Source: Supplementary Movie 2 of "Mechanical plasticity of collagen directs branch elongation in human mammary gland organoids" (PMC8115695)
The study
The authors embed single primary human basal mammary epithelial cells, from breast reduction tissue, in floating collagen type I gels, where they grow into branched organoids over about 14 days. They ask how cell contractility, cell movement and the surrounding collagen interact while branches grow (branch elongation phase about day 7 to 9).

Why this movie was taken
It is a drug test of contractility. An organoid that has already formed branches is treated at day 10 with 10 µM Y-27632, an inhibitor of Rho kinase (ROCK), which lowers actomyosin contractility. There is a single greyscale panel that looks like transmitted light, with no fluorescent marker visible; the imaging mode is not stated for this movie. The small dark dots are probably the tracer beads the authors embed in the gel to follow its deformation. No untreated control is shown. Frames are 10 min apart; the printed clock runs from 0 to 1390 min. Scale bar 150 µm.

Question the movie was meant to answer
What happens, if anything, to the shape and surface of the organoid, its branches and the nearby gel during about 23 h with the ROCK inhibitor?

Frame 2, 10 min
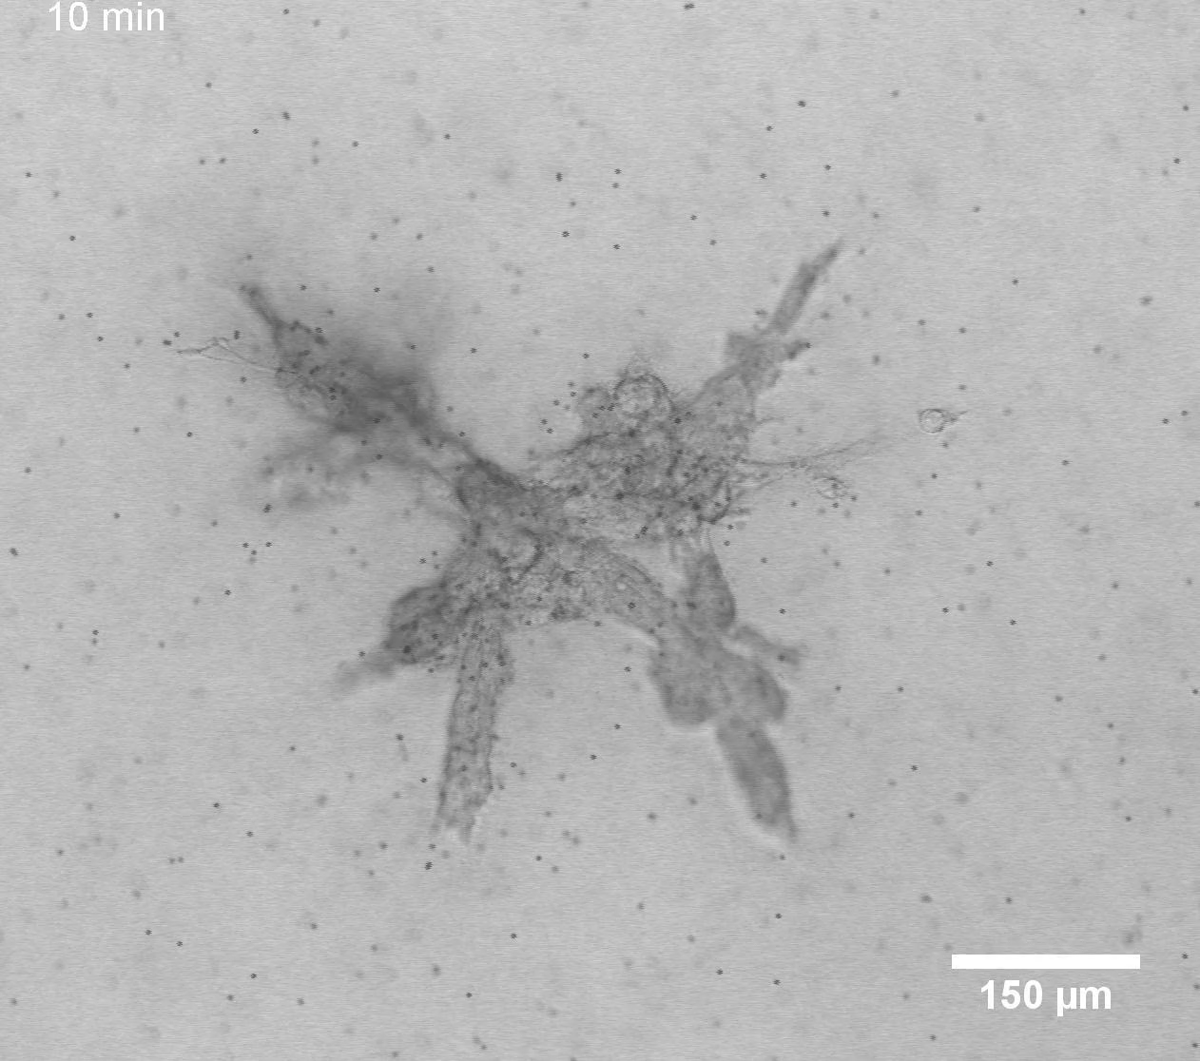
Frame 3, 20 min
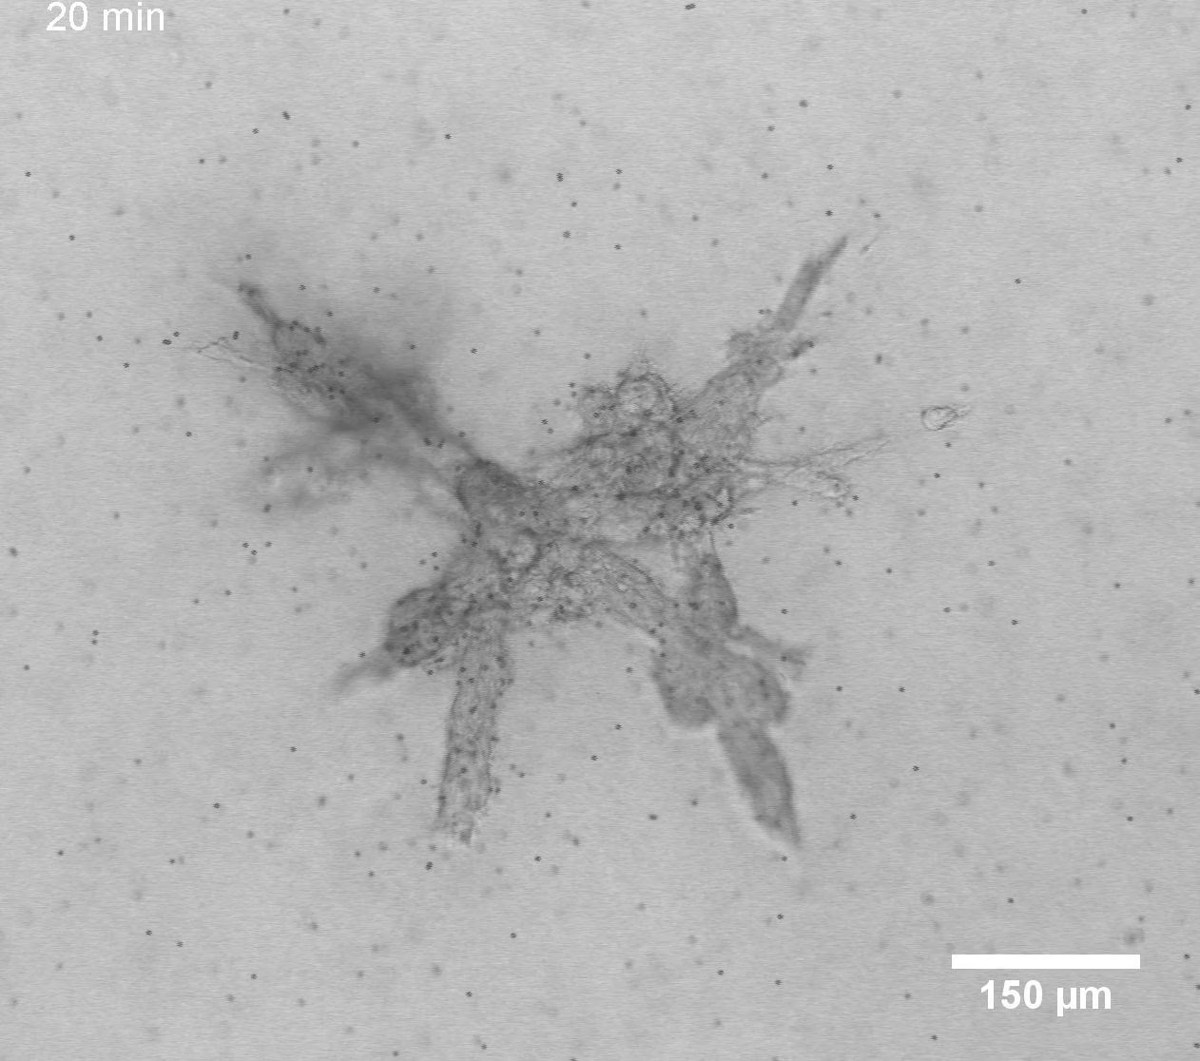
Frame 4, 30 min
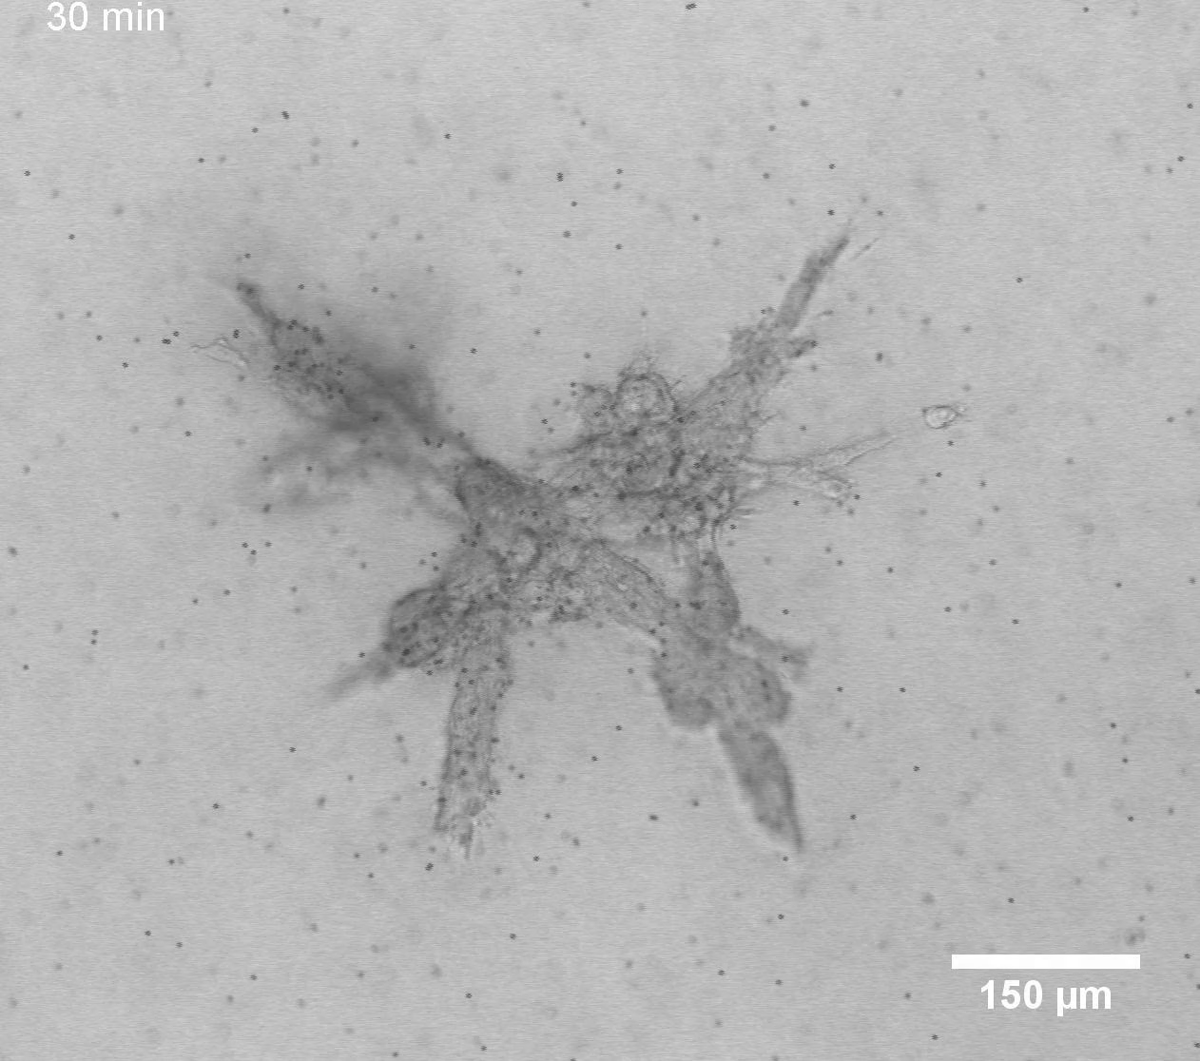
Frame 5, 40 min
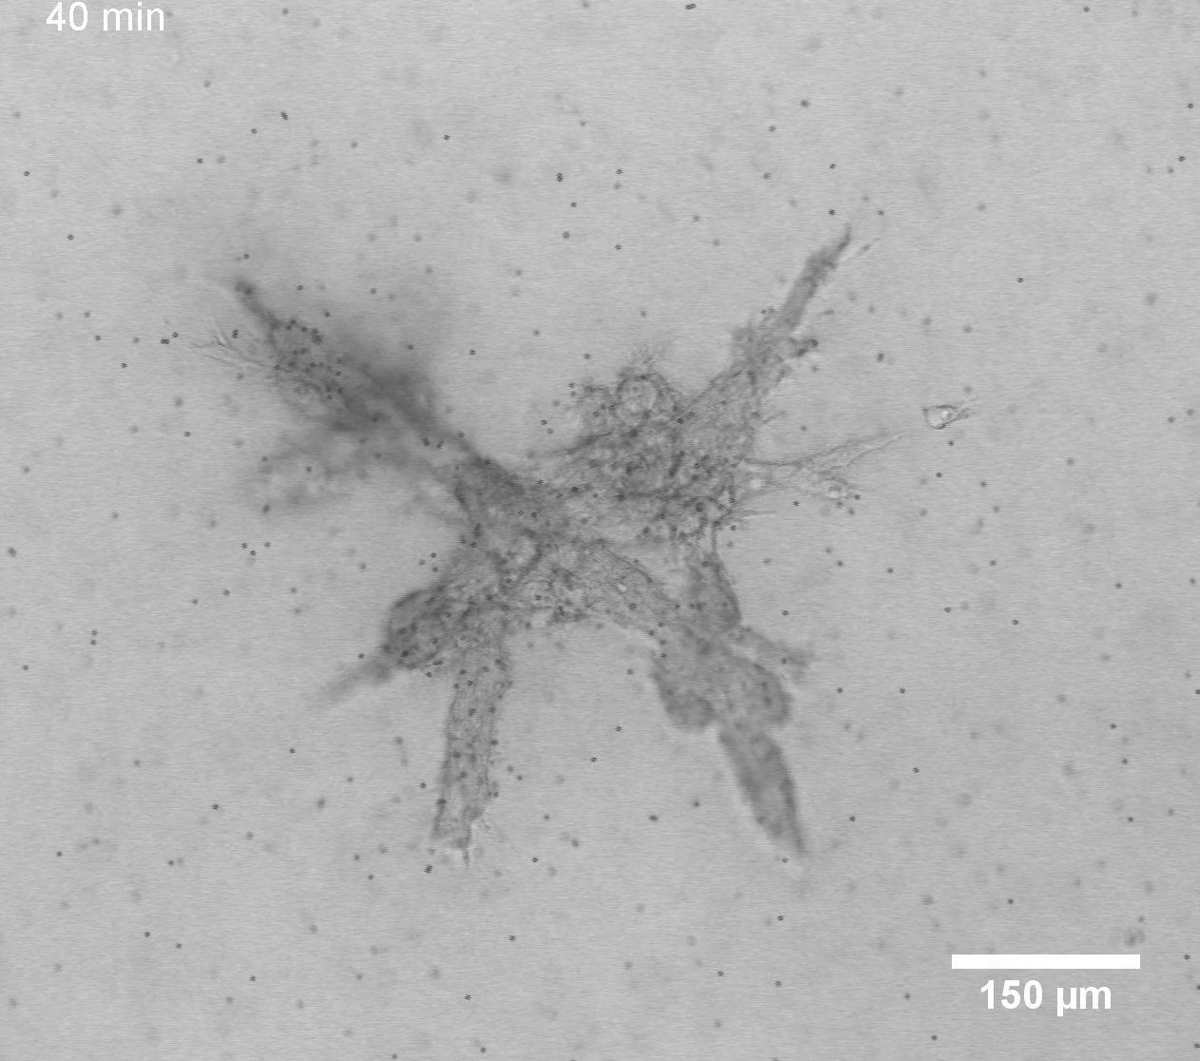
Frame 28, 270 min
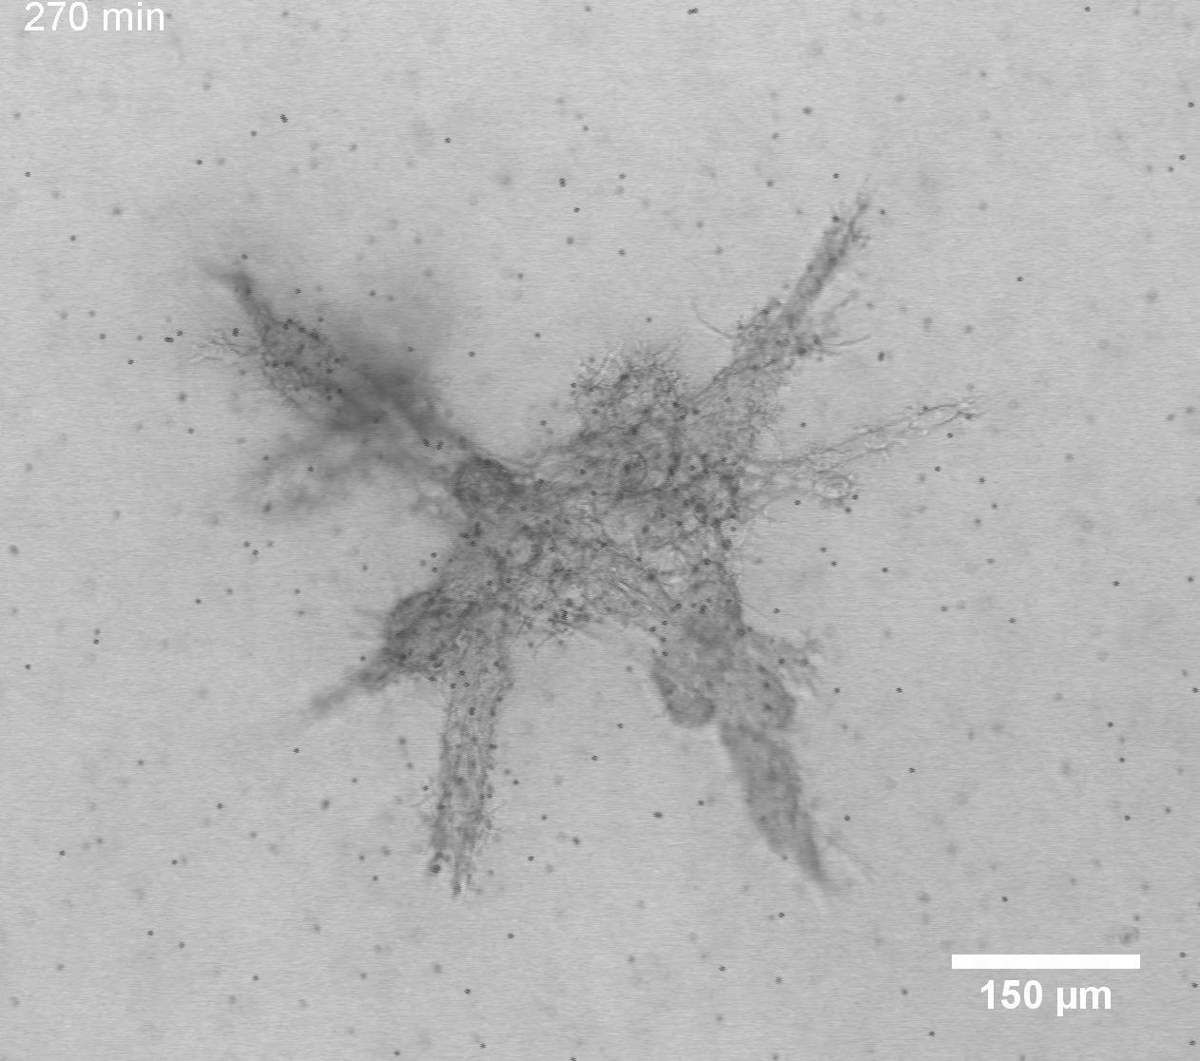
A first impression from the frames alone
Gel gives briefly, then compacts for about 21 h despite the ROCK inhibitor. Seen: my notes record beads creeping about 3 µm outward until about 100 min, reversing, then moving inward on all sides to the last frame, by roughly 25 to 35 µm after 270 min, with little dependence on distance. Known: ROCK inhibition should lower myosin-driven pulling, and MRCK can also support myosin light chain phosphorylation. Inference: traction falls at first, then either a ROCK-independent pull develops while cells extend long processes, or cells elsewhere compact the whole floating gel. Inward motion during net protrusion is the opposite of simple relaxation.

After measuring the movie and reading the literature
Gel loosens briefly, then shrinks despite ROCK drug
In one human breast organoid given a drug meant to weaken cell pulling, the surrounding collagen spread slightly for about 90 minutes and then shrank steadily for 21 hours by about 16% in area, although the paper's text describes deformations of only a few microns.

The tests that would settle the cause do not exist here: no vehicle, cell-free or drug-replenished gel, no myosin readout, and one treated organoid. What follows is a measured motion with an untested cause.

Cells in this system pull on collagen, and the gel stores that pull as tension. A ROCK inhibitor should release it. Bead tracking shows the gel expanding from the first interval to +1.75% in area at 90 min (direct fit 1.57%, 1.39-1.77), with 94 of 106 beads moving outward by a median 3.9 µm. The expansion is uneven, larger in x than y. It then reverses, and the gel contracts steadily to -14.3% at 1390 min. From 270 to 990 min, 80 of 80 retained beads move inward, median 19 µm; 65 of 65 do so to 1350 min, median 26 µm. Drift was removed and cannot mimic this.

Other movies support part of the reading. Cytochalasin D gives an expansion of similar size, faster, without reversal in 110 min; the Marimastat movie, begun directly after drug addition, shows none. So early loss of cell tension is likely. But HECD1 re-expands by about 0.9% midway, and untreated gels cycle (Fig 1f), so an ordinary relaxation is not excluded.

Compaction is not special to this drug: HECD1 -10.9% and Marimastat -19.5%. The one untreated movie shrinks only 1.3%, which counts against calling the late rate normal; it is a day 7, smaller organoid. Against the paper's own boxplot for basal organoids (about 15 µm in 12 h, Fig S1h), 19 µm is not reduced.

Where the late pull comes from is unclear. Motion grows from 12 to 32 µm with distance, about r^0.4 around the organoid, only slightly better than uniform shrinkage. I infer this organoid plus gel-wide compaction. Drug loss, adaptation and a ROCK-independent route remain open; persisting protrusions argue weakly against simple drug loss.

The paper says treatment prevented global contraction and left deformations of just a few microns. Its Fig S1k shows this organoid with tracks tens of microns long. The movie agrees with that figure and not with the sentence. I make no claim about anisotropy, which my whole-field fit cannot test.

The finding is a solid, quantified mismatch between text and movie in one organoid. Tension release and gel compaction are each known.

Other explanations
The late-phase causes overlap and none is tested. 1) Drug loss or adaptation restores ROCK activity (about 35%). For: a one-time dose; reversal by about 2 h. Against: protrusions persist and increase to the end. 2) ROCK-independent traction, via other myosin kinases or new protrusions (about 25%). For: compaction runs alongside protrusion. Against: no readout, and the same compaction occurs under HECD1 and Marimastat. 3) Gel-wide compaction by other organoids or a free edge as main source (about 35%). For: motion grows with distance; the fastest shrinkage (Marimastat) is beside a visible gel edge. Against: fitted centre in this organoid, exponent below 1. 4) Cell-free shrinkage, such as evaporation (about 10%). Against: untreated Movie 1 shrinks little; but it is another gel. For the early phase: 5) warming or osmotic swelling on drug addition (about 20%); against, 1 of 1 Marimastat movie. 6) An ordinary relaxation episode (about 15%). Either phase: 7) drift, focus or zoom artefact (under 3%): areal strain is immune to drift, and the paper's own tracks show inward motion.

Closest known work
Nearest: PMC8115695 (opened; the source). Same organoid and part of the same inward tracks in Fig S1k; a Cytochalasin D release without return in Fig 3b. Left as new: the two-phase time course, its size, its reach, and the conflict with 'just a few microns'. PMC4896628 (opened, passages): cancer spheroids contract collagen from seeding and keep it under tension; no ROCK-inhibitor experiment in the passages. PMC10805323 (opened, passages): Y-27632 and blebbistatin block fibroblast-induced mammary branching; no gel strain seen there. PMC3382645 (opened, passages): smooth muscle cells move collagen at long range; ROCK only in references. PMC5566449 (opened; no match for ROCK terms; abstract only used): PDGF-BB gel contraction via PI3K-PLCgamma-PKC-cofilin. PMC3940853, PMC4195943 (abstracts only): MRCK also drives myosin contractility. ROCK-independent floating-gel contraction by fibroblasts is from memory, not found in the searches, so a lead only.

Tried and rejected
Withdrawn on checking: (a) that near-equal x and y strain shows the drug removed anisotropy, because HECD1, Marimastat and the untreated movie also give near-equal strains, and a whole-field fit cannot compare tip with side; (b) that late compaction is at a normal untreated rate, because the one untreated movie is about ten times slower; (c) using organoid-zone beads against a zoom artefact, because that fit was unusable (R2 0.03). Rejected: stage drift; the frame 1 focus step; 1/r decay. Not settled: uniform shrinkage v r^0.4 (R2 0.79 v 0.82; four-frame fits about equal, 0.65 v 0.66). The early exponent ran to the edge of the tested range (1.5) and is not used. The Cytochalasin D pixel scale in a check was wrong; redone in a check. Branch length and protrusion timing were not measured.

